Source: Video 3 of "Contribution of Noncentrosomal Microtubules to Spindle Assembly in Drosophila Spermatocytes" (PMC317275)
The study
The authors film living Drosophila primary spermatocytes by time-lapse confocal microscopy as they go through meiosis I, and ask where spindle microtubules come from. In normal cells the abundant microtubules from the centrosomes make other sources hard to see, so they use two conditions that interfere with the usual migration of centrioles from the plasma membrane towards the nucleus before meiosis: mutation of abnormal spindle (asp), and transient treatment with the microtubule drug colcemid.

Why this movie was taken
It is the asp mutant case (asp E3/asp L1), to be compared with control and colcemid-treated cells in companion movies. Microtubules are labelled by GFP–α-tubulin, shown in grey (brighter means more tubulin); chromosomes are not labelled. Single panel, with parts of neighbouring cells in view. In the paper, time 0 is nuclear envelope breakdown, recognised by sudden entry of GFP signal into the nuclear region. No clock or scale bar is visible in the two frames seen; the frame interval of this movie is not stated (most recordings used 15–30 s).

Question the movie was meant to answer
Where and when do microtubules appear in an asp mutant spermatocyte during meiosis I, and how are they arranged over time?

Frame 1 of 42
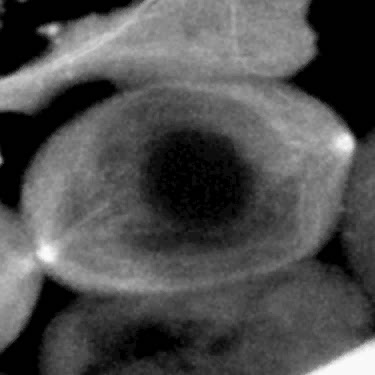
This primary spermatocyte is still before nuclear envelope breakdown in meiosis I. The nucleus excludes GFP–α-tubulin and stands out as a dark, round compartment in the middle of the cell, so the envelope is still a barrier between tubulin and the unlabelled chromosomes. Around it lies a zone of intermediate signal, probably where ER membranes and mitochondria leave less room for soluble tubulin.

In normal spermatocytes, the centriole pairs leave the plasma membrane before division and approach the nucleus as their centrosomes mature. Their asters then supply so many microtubules that any other source is hidden. Here, in the asp mutant, two intense tubulin foci, almost certainly the centrosomes, sit at the cell surface at nearly opposite ends of the cell. They are already nucleating: faint fibres run from one of them toward the nucleus, and microtubule-rich bands follow the cortex. The centrosomes are therefore active but misplaced, separated from the nucleus by a wide stretch of cytoplasm.

That separation is the experiment. Once the envelope opens and tubulin enters, any microtubules that appear near the chromosomes or nuclear remnants without connecting to these distant asters would point to a second source. No such population is visible yet.

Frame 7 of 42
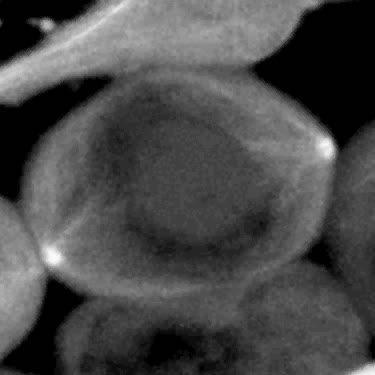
The nuclear envelope has lost its barrier function, so this interval contains time 0 of meiosis I. GFP–α-tubulin begins to enter the nucleus at about frame 2, when the nuclear signal is already well above its starting level, and it climbs step by step until it levels off at frame 7. By now the nuclear region is evenly grey and brighter than the dark crescents around it. A graded, uniform fill suggests that soluble tubulin diffuses in through a leaky envelope, probably as pore complexes come apart, rather than through one large tear.

The dark rim supports the earlier idea of a membrane-rich zone that leaves little room for tubulin. In Drosophila spermatocytes, layers of membrane are known to persist around the nuclear region after permeabilization (PMC4042853, PMC5004606).

The centrosomes stay at the cortex, and their fibres reach toward the nuclear region but seem to stop at its edge. The cell also rounds slightly, bringing them about 8% closer together. No filaments are resolved inside the nuclear space: tubulin is now available near the chromosomes, but visible assembly there has not begun.

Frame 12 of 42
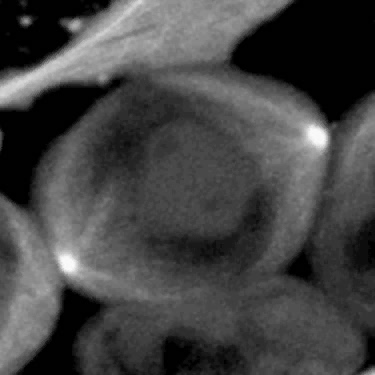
The nuclear region, though open to tubulin, still assembles no microtubules that can be resolved, while one of the two centrosomes visibly steps up. Its cortical focus covers almost twice the area it had at frame 7, as expected of a centrosome recruiting more γ-tubulin on entry into division. The other focus grows by only about a fifth and is no larger than at frame 1, so a small focus shift could account for part of the change in both. Their asters spread as broad bundles along the cortex and around the nuclear region rather than into it. The persistent dark, membrane-rich rim probably helps deflect them, but distance alone may also limit their reach.

The nuclear region stays evenly filled and contracts slightly, so free tubulin alone has not been enough for visible assembly there. Two faint darker patches near opposite sides of it are probably condensing bivalents excluding tubulin, since at least one keeps its place over several frames, though chromosomes are unlabelled.

The cell continues to round, and the centrosomes come about 5% closer together. They remain at the plasma membrane, so this reflects the change in cell shape, not rescued migration.

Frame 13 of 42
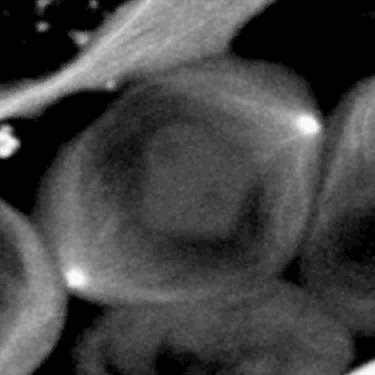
The spermatocyte has not yet started visible microtubule assembly near its chromosomes. The nuclear region remains evenly filled with GFP–α-tubulin and free of resolved filaments. Its faint darker patches persist, which modestly supports condensing bivalents over noise, though chromosomes are still unlabelled.

The line between the two centrosomes turns by about 6°, but their spacing barely changes and both stay at the cell surface. Neighbouring cells shift too, so the spermatocyte has probably turned or been nudged within the cyst; centrosomes sliding along the cortex would be an alternative. Neither would bring them closer to the nucleus.

Both asters remain active. One now sends clearer fibres along the cortex and toward the nuclear region, while the other's inward bundle fades, which a slight change in optical section could explain. The dark, membrane-rich rim still separates these asters from much of the nuclear region.

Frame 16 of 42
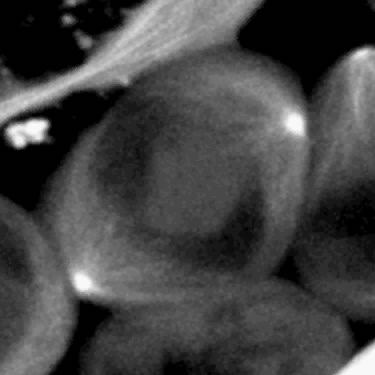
The spermatocyte keeps rounding, and its centrosomal arrays are reshaped with it, while the nuclear region still assembles no resolved microtubules of its own. The centrosomes are again about 5% closer together but stay against the plasma membrane, so cell shape, possibly with some tilt, explains this better than inward migration. One aster's main bundle, fairly straight before, now arcs beneath the cortex; the opposite aster fans along the cell edge.

The dark, membrane-rich zone is becoming uneven. It persists as crescents flanking the line between the centrosomes, one of them broader now, but on the side facing the arcing aster the nuclear region's edge blurs into the surrounding cytoplasm. Growing microtubules may be pushing or transporting membranes aside there, although a change in optical section could contribute. Faint fibres approach this side without clearly entering.

The faint patches I tentatively called bivalents are no longer distinct, so that identification is weaker; they may have left the focal plane.

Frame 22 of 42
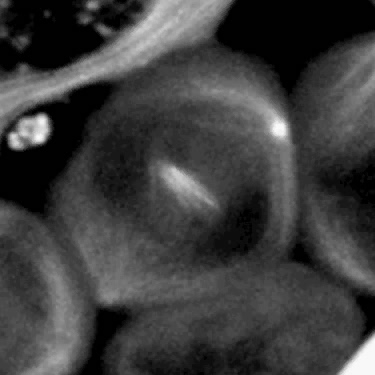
The spermatocyte now builds microtubules from a second source, the population this experiment was meant to reveal. A small tubulin focus appears inside the nuclear region at frame 17, about a fifth of the region's width in from the dark, membrane-rich rim. Filaments then extend, mostly inward, while the outer end reaches the rim by about frame 20. They splay slightly and thicken into a spindle-shaped bundle, although a shift in optical section at frame 22 probably adds to its width.

The bundle lies almost perpendicular to the line between the centrosomes, and no fibres visibly join it to either aster, so it is hard to explain as centrosomal growth; a link outside this optical plane can't be excluded. Nuclear envelope remnants are one possible nucleating site. Bivalents are another: a dark patch like those seen before the focus appeared is visible again beside the bundle from about frame 20. Other work has found microtubules nucleating at kinetochores and other sites inside the nucleus of spermatocytes (PMC4042853). Because assembly starts well after tubulin entry, it probably needs a local nucleating or stabilizing activity; bundling by motors or crosslinkers could then align the filaments.

Both centrosomes remain cortical through frame 21. One then fades abruptly while its aster's fibres blur, more likely leaving focus than losing activity.

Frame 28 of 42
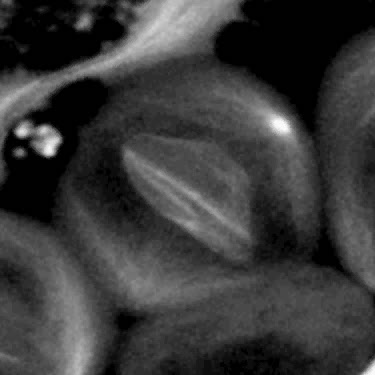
The acentrosomal microtubules lengthen into a set of long bundles and appear to reshape the nuclear region. Their overall length barely changes from frame 22 to 24, then rises quickly, roughly doubling by now. Both ends advance, the inner one further. The compact bundle opens into several thinner ones that converge at one end, on the side where the first focus appeared, and spread toward the other. Polymerization probably drives the lengthening; since the bundles thin as they lengthen, motor-driven sliding may contribute, as may a shift in focus.

The nuclear region stretches along this axis into an angular, sharply bounded lens, with the bundle tips at its corners, pressed against the dark rim. Stiff bundles are probably pushing on the persistent membranes, which seem to confine the array. Faint fibres along the margins could be additional assembly there.

Neither centrosomal aster visibly joins the bundles, which still run across the intercentrosomal line. The faded centrosome partly returns at the cortex around frames 25–26 before blurring again, supporting loss of focus rather than activity.

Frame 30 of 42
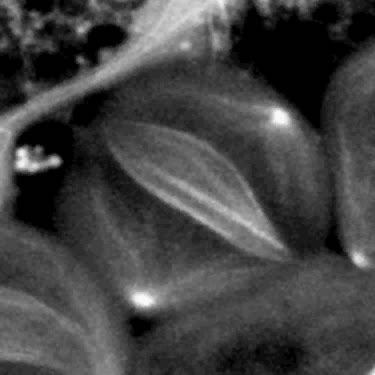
The acentrosomal array is now organized like a two-ended spindle, with no visible centrosome at either tip. The lens-shaped nuclear region is about a third longer and tapers at both ends, but nearly all of this appears in one step at frame 29, then holds through frame 30. The second centrosome and a neighbour's come into focus at that same step, so an altered optical section, or a gap in recording, probably accounts for part of it.

Continuous fibres now line both margins of the lens, strengthening the hint of assembly along the persistent membranes, though membrane-anchored microtubules and bundles merely pressed against them look alike. The central bundles now converge at the end opposite the first focus, so focusing is not fixed at that site. Motors or crosslinkers could gather the ends, or the tapering membranes could squeeze them together.

Both centrosomes remain cortical and active, on an axis almost perpendicular to the array. Their asters flank the dark rim without visibly joining it.

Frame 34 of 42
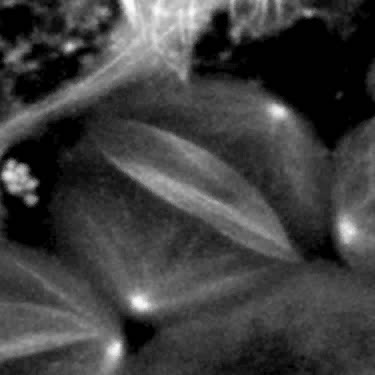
The acentrosomal array regroups: its separate microtubules gather into fewer, thicker bundles. The central bundles and those along one margin draw together, forming one broad band by frame 34, while the opposite margin also thickens. This is concentrated in the half where the first focus appeared; the far half dims, and total tubulin signal in the lens falls by about 15%. Rearrangement of existing microtubules, with crosslinkers and motors zipping neighbouring bundles together, therefore fits better than new polymerization, although a focus change may contribute. A darker gap left between the two bundle groups may hold a bivalent or simply fewer microtubules.

The lens narrows by roughly 10–15% and lengthens slightly. Bundles drawing inward, or tension in the persistent membranes, could produce this shape. The stability of the two-ended form through these frames argues that it is a real arrangement, whatever caused the jump at frame 29.

Both centrosomes stay cortical, and their spacing no longer shrinks. One aster fans more fibres toward the array, including a bundle running toward one tip, but none clearly joins. In a neighbouring cell, bundles do converge near a cortical centrosome, so the separation seen here may not be universal.

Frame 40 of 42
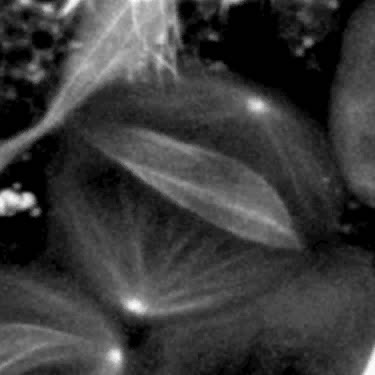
The acentrosomal array holds its two-ended form, but its bundles loosen again rather than compacting further. The broad central band narrows to a thin bundle from about frame 36, while signal spreads more evenly through the lens and the end opposite the first focus becomes blunter. Bundles may be separating or turning over, though a shift in optical section could thin the band too. The dark gap beside the central bundle persists near mid-array and becomes a rounder patch. That fits a bivalent excluding tubulin better than a passing gap between fibres; chromosome ghosts of this kind are known in spermatocytes with labelled tubulin (PMC4042853).

Array length and centrosome spacing stay almost constant, suggesting that assembly and loss are roughly balanced. Array and centrosomes make small turns together, staying nearly perpendicular, so the whole cell is probably moving. Sharing this motion does not require a direct link between them.

One cortical aster resolves into a clearer fan of fibres, most of which fade in the dark zone. One of its bundles comes close to joining: at frame 38 it can be followed about 85% of the way to one array tip, but by frame 40 it reaches only about half as far. Neither a cleavage furrow nor any anaphase-like elongation is visible, but without labelled chromosomes the meiotic stage cannot be fixed.

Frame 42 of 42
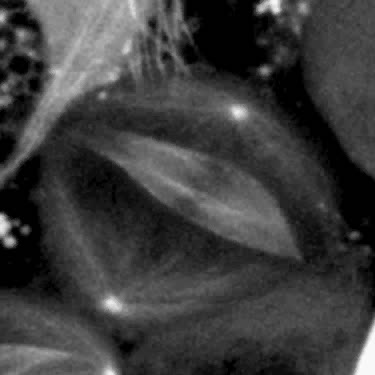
The spermatocyte ends the movie with two separate microtubule populations: an acentrosomal, two-ended array in the nuclear region and asters from centrosomes that never left the cortex. The array's length and orientation barely change, but its central bundle becomes shorter and less continuous, its marginal fibres lose definition, and one end draws into a faint taper. Microtubule turnover could do this, but one aster's inward fibres fade at the same time, so a shift in optical section is at least as likely.

The dark patch beside the central bundle, present since about frame 34, is now joined by a smaller one on the bundle's other side, also near mid-array. Persistence and position make bivalents excluding tubulin a reasonable reading of the first; the second is too brief to judge, and gaps between microtubules would look similar.

Across the movie, the delayed focus inside the nuclear region, the array's axis across the intercentrosomal line and the lack of a continuous connection to either aster all support a second microtubule source. They do not show whether membranes or chromosomes nucleate it. No furrow or anaphase-like elongation appears by the last frame.

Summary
Spermatocytes normally bring their centrosomes to the nucleus before meiosis I, so centrosomal microtubules hide any other source. In this asp mutant, both centrosomes stay at the cortex, at opposite sides of the cell, from frame 1 to frame 42. Both have asters, although one leaves focus in frames 22–28, and only one focus clearly enlarges by frame 12. As the cell rounds, their spacing falls by more than a quarter by frame 29 and then holds.

The nuclear envelope becomes permeable from about frame 2, and tubulin fills the nuclear region by frame 7. No filaments resolve there until frame 17, when a focus appears inside it, a short way in from the membrane-rich rim. Filaments grow mostly inward from it and form a compact bundle by frame 22, nearly perpendicular to the line between the centrosomes. The bundle lengthens at both ends and splits after frame 24. From frame 29 the array is lens-shaped and two-ended, although part of that jump probably reflects a changed optical section.

Bundles gather by frame 34, without a rise in total tubulin signal, and loosen by frame 40, while array length stays nearly constant. A dark patch beside the central bundle from about frame 34 is probably a bivalent. The array probably assembles by local nucleation, followed by bundling and confinement within persistent membranes.

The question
The movie answers where, and in what order, microtubules appear, but only partly when, because the frame interval is unknown. One population comes from the cortical centrosomes and is present from frame 1. The second appears in the nuclear region at frame 17, about 15 frames after tubulin begins to enter and 10 after it levels off. It is a compact bundle at frame 22, several long bundles by frame 28, and a two-ended array from frames 29–30 to 42, lying across the intercentrosomal axis. No continuous link to either aster is visible, which supports acentrosomal assembly. One astral bundle approaches a tip at frame 38, long after the array formed, and links outside the plane remain possible. With chromosomes and membranes unlabelled, the nucleating site is not proven. Other work traces such microtubules both to persistent nuclear membranes and to kinetochores and other nuclear sites (PMC4042853).

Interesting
1. Assembly lags behind tubulin entry (frames 7–17). Free tubulin may not be sufficient, and a nucleator or stabilizer may need activation; Augmin and γ-tubulin are known to be needed for acentrosomal nucleation in spermatocytes (PMC4042853). I am fairly sure of the lag in this plane, but not of its cause. Film z-stacks with labelled γ-tubulin, Augmin, chromosomes and membranes, then deplete each factor and time the first focus.

2. The array tapers at both ends without visible centrosomes, although asp is mutated (frames 29–42). Unfocused poles and detached centrosomes are reported in asp mutant male meiosis (PMC10047693), so residual Asp, other motors or membrane squeezing might gather these ends. I am moderately sure of the shape and unsure of the mechanism. Compare an asp null, reduce the motor Ncd, and cut bundles or membranes by laser.

3. The nuclear region stretches along the bundles as they lengthen (frames 24–29), so microtubules may push on persistent membranes. I am moderately sure of the correlation, less of its size given the frame 29 jump. Label ER membranes and depolymerize microtubules acutely: the region should round up if they hold it stretched.

